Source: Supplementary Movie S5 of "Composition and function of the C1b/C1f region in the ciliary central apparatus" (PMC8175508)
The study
The authors use the ciliate Tetrahymena thermophila to ask which proteins make up one projection (C1b/C1f) on the central microtubules of motile cilia, and what these proteins do in ciliary beating. They remove candidate genes and compare swimming, cilia motion and cilia structure with wild type.

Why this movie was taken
It is one of a set filming beating cilia with a high-speed video camera in wild-type and mutant cells. This one should show ADGB-coDel cells, in which the gene for the androglobin-like protein Adgb was targeted by co-Deletion; not all gene copies were lost, so it is a knockdown. Single greyscale panel, with no fluorescent marker. 34 frames, 250 by 250 pixels; frame interval and scale are not given.

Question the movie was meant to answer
How do cilia move in cells with reduced Adgb?

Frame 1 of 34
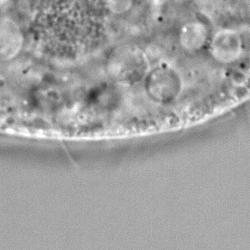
The cell is a Tetrahymena, seen along one flank, and it swims by beating rows of cilia anchored to basal bodies in its cortex. In each motile cilium, dynein arms slide nine outer doublet microtubules past one another. Radial spokes link the doublets to the central pair, whose projections, including C1b/C1f, are thought to help decide which dyneins pull and when. In wild-type ciliates this coordination produces a fairly straight, sweeping power stroke, then a recovery stroke in which the cilium bends and travels close to the cell surface. This movie probably tests whether that cycle survives when the androglobin-like protein Adgb is reduced, not wholly removed.

The cell looks well preserved, with a smooth, continuous cortex, round vacuoles that are probably food vacuoles, and a granular body consistent with the macronucleus. One cilium is clearly resolved, reaching obliquely into the medium as a thin, nearly straight shaft; a fainter one may lie close to the cortex farther along. The straight shaft could belong to a power stroke, but a paused cilium would look the same, so one frame gives neither direction nor speed. Few cilia are sharp, probably because most lie outside the focal plane, so this is not evidence of cilia loss.

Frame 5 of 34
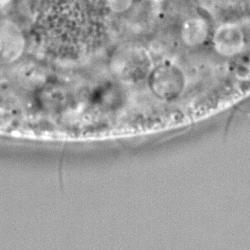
The cilia are actively beating, which settles the question left open at frame 1: the resolved cilium was not paused. It swings from its oblique position until it stands almost perpendicular to the cortex, staying extended with a shallow curve whose tip trails the base. That is what viscous drag would do to a shaft driven from below, so this is probably a power stroke, with dyneins on one side of the axoneme pulling. Its visible length also grows as it tilts into the focal plane, so this is not growth.

Farther along the flank another cilium comes into view and tips in the same direction, already past perpendicular. Between them a third lies low along the cortex. By frames 4–5 it gains a small bend at its base that bulges against the stroke direction, so it is probably leaving a finished stroke and starting recovery. Neighbours thus share a stroke direction but differ in phase, as in metachronal beating. The cell body turns by about 2° and the flank shifts opposite to the strokes, consistent with thrust, though cilia out of view or drift could do the same. Reduced Adgb, if this is that strain, has not abolished beating; beat frequency cannot be judged yet.

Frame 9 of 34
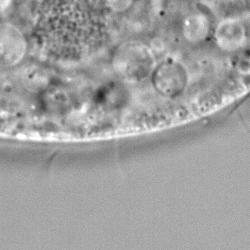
The cilia are passing through successive phases of the beat cycle, and the two halves of the cycle now look different. The first cilium leans past perpendicular, with its base side leading and its distal part fading as it leaves focus, so it is probably finishing its power stroke. Next along the flank, a second cilium rises from a slanted position to nearly perpendicular, sweeping the same way. Farther on, one cilium flattens toward the cortex while a neighbour lifts away from it. This staggering strengthens the case for metachronal coordination.

The low cilium's basal bend tightens into a hairpin that travels against the power-stroke direction, then shows only as a bright spot, perhaps the bend seen end-on. This supports the reading that it has entered recovery. Dyneins are probably now bending the axoneme locally, keeping it near the surface where it wastes little thrust. So both strokes appear to persist here; subtle Adgb defects would need measurement against wild type.

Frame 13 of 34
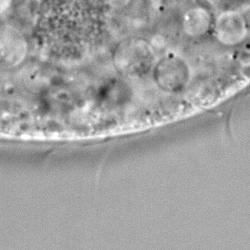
The cilia carry the stroke along the flank, each at its own phase. The first cilium settles toward the cortex at the end of its sweep. The second passes perpendicular and leans forward. Farther along, the cilium that was lifting away at frame 9 goes past perpendicular to the local surface and leans roughly 25° in the stroke direction. Both moving shafts stay extended, with their distal parts trailing. Bending is therefore probably driven from near the base while water drags on the rest, as expected of a power stroke.

The bright spot moves the opposite way, close to the cortex, and a faint shaft now connects it to the surface. This strengthens the recovery-stroke reading: a cilium is being drawn back low, with its bend or tip probably seen end-on. Thin lines also appear against the cortex near the second cilium, perhaps other cilia folded in recovery.

The cortex and vacuoles turn together by about 2°, so the whole cell is rotating; the few visible cilia cannot be credited with driving it. Both strokes and their staggered timing still appear to persist here.

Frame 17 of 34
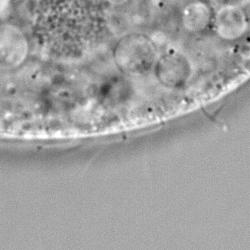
The cilia keep handing the beat along the flank, and one now makes the switch from recovery to power stroke. The low cilium carrying the bright spot stops running along the cortex; its shaft sharpens and swings outward from a fixed base, straightening as it goes. Active sliding has probably switched to the dyneins on the opposite side of the axoneme, the kind of control the central pair is thought to exert. The bright spot stays at the shaft's outer end, so it is more likely the tip or a distal part seen end-on than a sharp bend.

The cilium beside it, already past perpendicular, tilts further in the power-stroke direction until the two cross in projection, later in its stroke than its neighbour. The second cilium leans further and fades as it finishes. Between these, a fainter shaft stands upright at frames 16–17, probably a cilium of an out-of-focus row in mid-stroke. Thin shafts now lie parallel to the cortex, one with a dark spot moving against the power stroke, consistent with a recovery bend. Reversal therefore still works here, though its timing could still be altered.

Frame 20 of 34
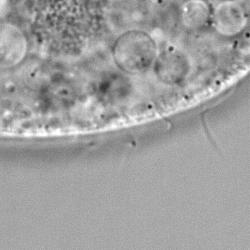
Three neighbouring cilia now occupy successive stages of the beat. The cilium that had just reversed is in its power stroke: pivoting at its base, it goes from oblique to nearly perpendicular and reaches its full visible length. Its bright spot disappears as the shaft lengthens, supporting the idea that the spot was a distal part seen end-on, which has since swung into focus.

The cilium that crossed it sinks until it lies along the cortex as a low arc, its stroke finished and recovery probably next. In the other direction along the flank, a folded cilium leaves the surface as a short hook with a bright distal part. That resembles its neighbour before straightening, so it is probably making the same switch between opposing dynein sets.

Dynein switching thus appears to recur from one cilium to the next, and the phase seems to pass locally in the power-stroke direction, though three cilia, perhaps from different rows, are few. Other bends still travel back near the cortex, so recovery continues alongside.

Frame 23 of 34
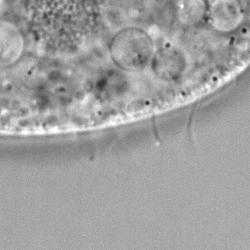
The folded cilium now completes its switch into a power stroke, as expected at frame 20. Its hook opens into a shaft that swings from oblique to slightly past perpendicular. A bright end persists and the visible shaft remains shorter than its neighbour's, so the distal part probably still points out of focus. That neighbour, ahead in phase, passes well beyond perpendicular, its tip trailing through the water. Judged by their proximal shafts, the formerly folded cilium reaches perpendicular about four frames after this neighbour did, supporting a phase lag passed in the power-stroke direction.

Farther along, one cilium bearing a dark spot briefly opens into a faint arched shaft, then leaves focus. Another dark spot moves outward from the cortex, probably the distal end of a cilium beginning its own switch. Meanwhile the low arc barely changes, so its recovery is not yet evident.

The cell keeps turning slowly and shifts inward and slightly with the strokes, which weakens the earlier thrust reading; drift or out-of-view cilia could explain it.

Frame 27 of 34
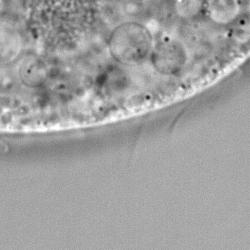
The two neighbouring cilia carry their power strokes through together, keeping their phase lag. The cilium with the bright end swings from near upright to well past perpendicular; its shaft lengthens as the bright end fades. That supports the earlier reading that the spot was an out-of-focus distal part.

Its neighbour, already ahead, leans closer to the cortex. Its proximal part lies flatter while the tip lags, as if the base still drives against drag. Sliding on the power-stroke side is probably near its limit, and the opposing dyneins should take over next, but neither cilium has yet been seen reversing.

The leading shaft looks shorter and the other fainter, probably because both sweep out of focus. The dark-ended cilium farther along shows only a faint shaft, then is lost, so its expected power stroke is not confirmed. Farther still in the stroke direction, another cilium lifts off the surface as a bright-ended hook (frames 25–27), much like its predecessors leaving recovery, so the switch probably keeps passing that way. The low arc fades without visible recovery. The cell has by now turned about 11°, and a vacuole sharpens as it shifts through focus, so thrust cannot be inferred.

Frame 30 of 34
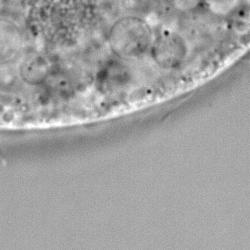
The leading cilium reaches the end of its power stroke and settles toward the cell surface. Its tip keeps sweeping in the stroke direction, in smaller steps than the earlier upright swing, and by the end the shaft lies low and only gently curved, traceable almost to its base. The tip has partly caught up with the base, as expected when basal drive wanes and drag relaxes. Sliding is probably near its turning point, but no recovery bend is visible yet. Because more of the shaft is visible again, its earlier shortness was probably a focus effect.

The cilium behind it leans steeply over, then fades against the cortex, so its stroke probably ends soon afterward, though its reversal is not seen. Farther on in the stroke direction, the hooked cilium opens: a short shaft joins its bright end to the cortex at frame 28, and the end then moves outward even as the cortex shifts inward. Its predecessors opened the same way as they left recovery, so this cilium is probably starting its stroke, although it lies at the limit of the view and its later course may be hidden.

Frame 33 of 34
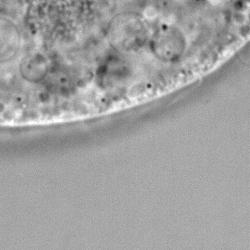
The leading cilium passes from power stroke to recovery, the reversal not seen at frame 27 or 30. Its distal part first fades while the shaft still lies low and nearly straight. A tight curve then appears where it meets the cortex, bulging against the power-stroke direction, while the rest still points the way the stroke went. By the end a short proximal stub stands out from the surface, with only a faint length of shaft beyond it. This is how recovery should begin: the opposing dyneins probably start sliding near the base, making a bend that later travels toward the tip.

Once the cell's rotation is allowed for, this bend sits at the same base as the hairpin of frames 4–6, which became the bright-spotted cilium. So one cilium has probably gone through a whole cycle, recovery, power stroke and renewed recovery, in about 27 frames. An overlapping neighbour is now a less likely explanation.

The bright end farther along is lost beside the limit of the view, so its stroke cannot be followed. The cortex keeps moving inward. Both halves of the beat, and both switches, persist here; any effect of reduced Adgb on their timing would need measurement.

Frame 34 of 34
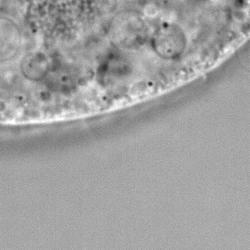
The leading cilium probably continues into early recovery, though a single frame step shows little. Its short bend stays at the cortex and lies slightly farther against the power-stroke direction, by a bit more than the cell itself has moved. The faint shaft beyond it has almost vanished. A recovery bend starting to move would look like this, with opposing dyneins sliding near the base and the distal cilium leaving focus. The bend at this same base took a similar step at frames 6–7, one cycle earlier, which favours this reading, but the movie ends before the new bend can be followed outward.

The cortex, vacuoles and granules move together, and the cell has turned about 15° in all, so this is whole-cell rotation with some drift, not internal flow. No cilium is now seen upright, but this is probably a matter of focus and phase, not stopped beating. If these are Adgb-knockdown cells, the remaining protein permits power strokes, recovery and probably metachronal coordination. Without a frame interval, altered frequency or waveform cannot be excluded.

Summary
The Tetrahymena cell beats cilia anchored in its cortex. Dyneins slide microtubule doublets, and alternation between opposing dynein sets, thought to be guided by the central pair, should produce each power and recovery stroke. The frame interval is unknown, so times are frame numbers.

The first cilium swings from oblique at frame 1 to nearly perpendicular at frame 5 and lies low by frame 13. Another cilium can probably be followed through a whole cycle. It lies low at first, forms a bend at its base at frames 4–6, and is drawn back near the cortex with a bright spot. It swings outward at frame 17, is nearly perpendicular at frames 19–20, and lies low by frame 30. At frames 32–34 a bend forms again at the same base. Its cycle therefore takes about 27 frames, with recovery and power stroke each near half. The hooked cilium behind it opens by frame 23, about four frames later in phase, and another hook opens farther on by frame 28. The cell meanwhile turns steadily by about 15° and drifts, so thrust cannot be assigned to the visible cilia.

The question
This movie answers the question partly. If these are Adgb-knockdown cells, their cilia remain motile and make extended power strokes (frames 1–5 and 17–30), with low, bent recovery movements (frames 4–16). Recovery switches to power stroke at frames 17–23, and the opposite switch appears at frames 4–6 and again at frames 32–34. Neighbours beat out of phase, consistent with metachrony. The movie cannot show whether frequency, amplitude or waveform is altered, because frame interval and scale are unknown and only one cilium is followed through a cycle. Residual Adgb means that these cilia cannot show whether the protein is dispensable, and the genotype itself is uncertain.

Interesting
1. Two metachronal patterns overlap. Fainter cilia become upright in succession against the power-stroke direction (frames 5, 10 and about 17), while sharper ones do so with it (before frame 3, then about frames 9, 19 and 23). Different rows at different depths may explain this, or coordination may be locally irregular. Confidence is low. Phase maps of identified rows in wild type and mutant would test this.

2. Bright or dark spots mark distal parts of several cilia as they leave recovery, and at least one bright spot disappears as its shaft lengthens (frames 17–20). The beat probably leaves the focal plane, as other work on Tetrahymena also finds, with the two strokes in different planes (PMC6208767, PMC12399478), so flat tracing would underestimate its bends. Confidence is moderate. Fast multi-plane or holographic imaging could reconstruct the path.

3. Beating may be slow. The followed cilium repeats after about 27 frames, whereas the ciliary pattern on part of the flank in the movie that file order suggests is wild type repeats after about 15–16. If both were filmed at the same rate, this cilium beats at little more than half the wild-type frequency. Confidence is low: frame rates are not given, the file match is assumed, and this is one cilium in one cell. Known frame rates and many cilia per strain, including Adgb-rescued cells, would decide it.

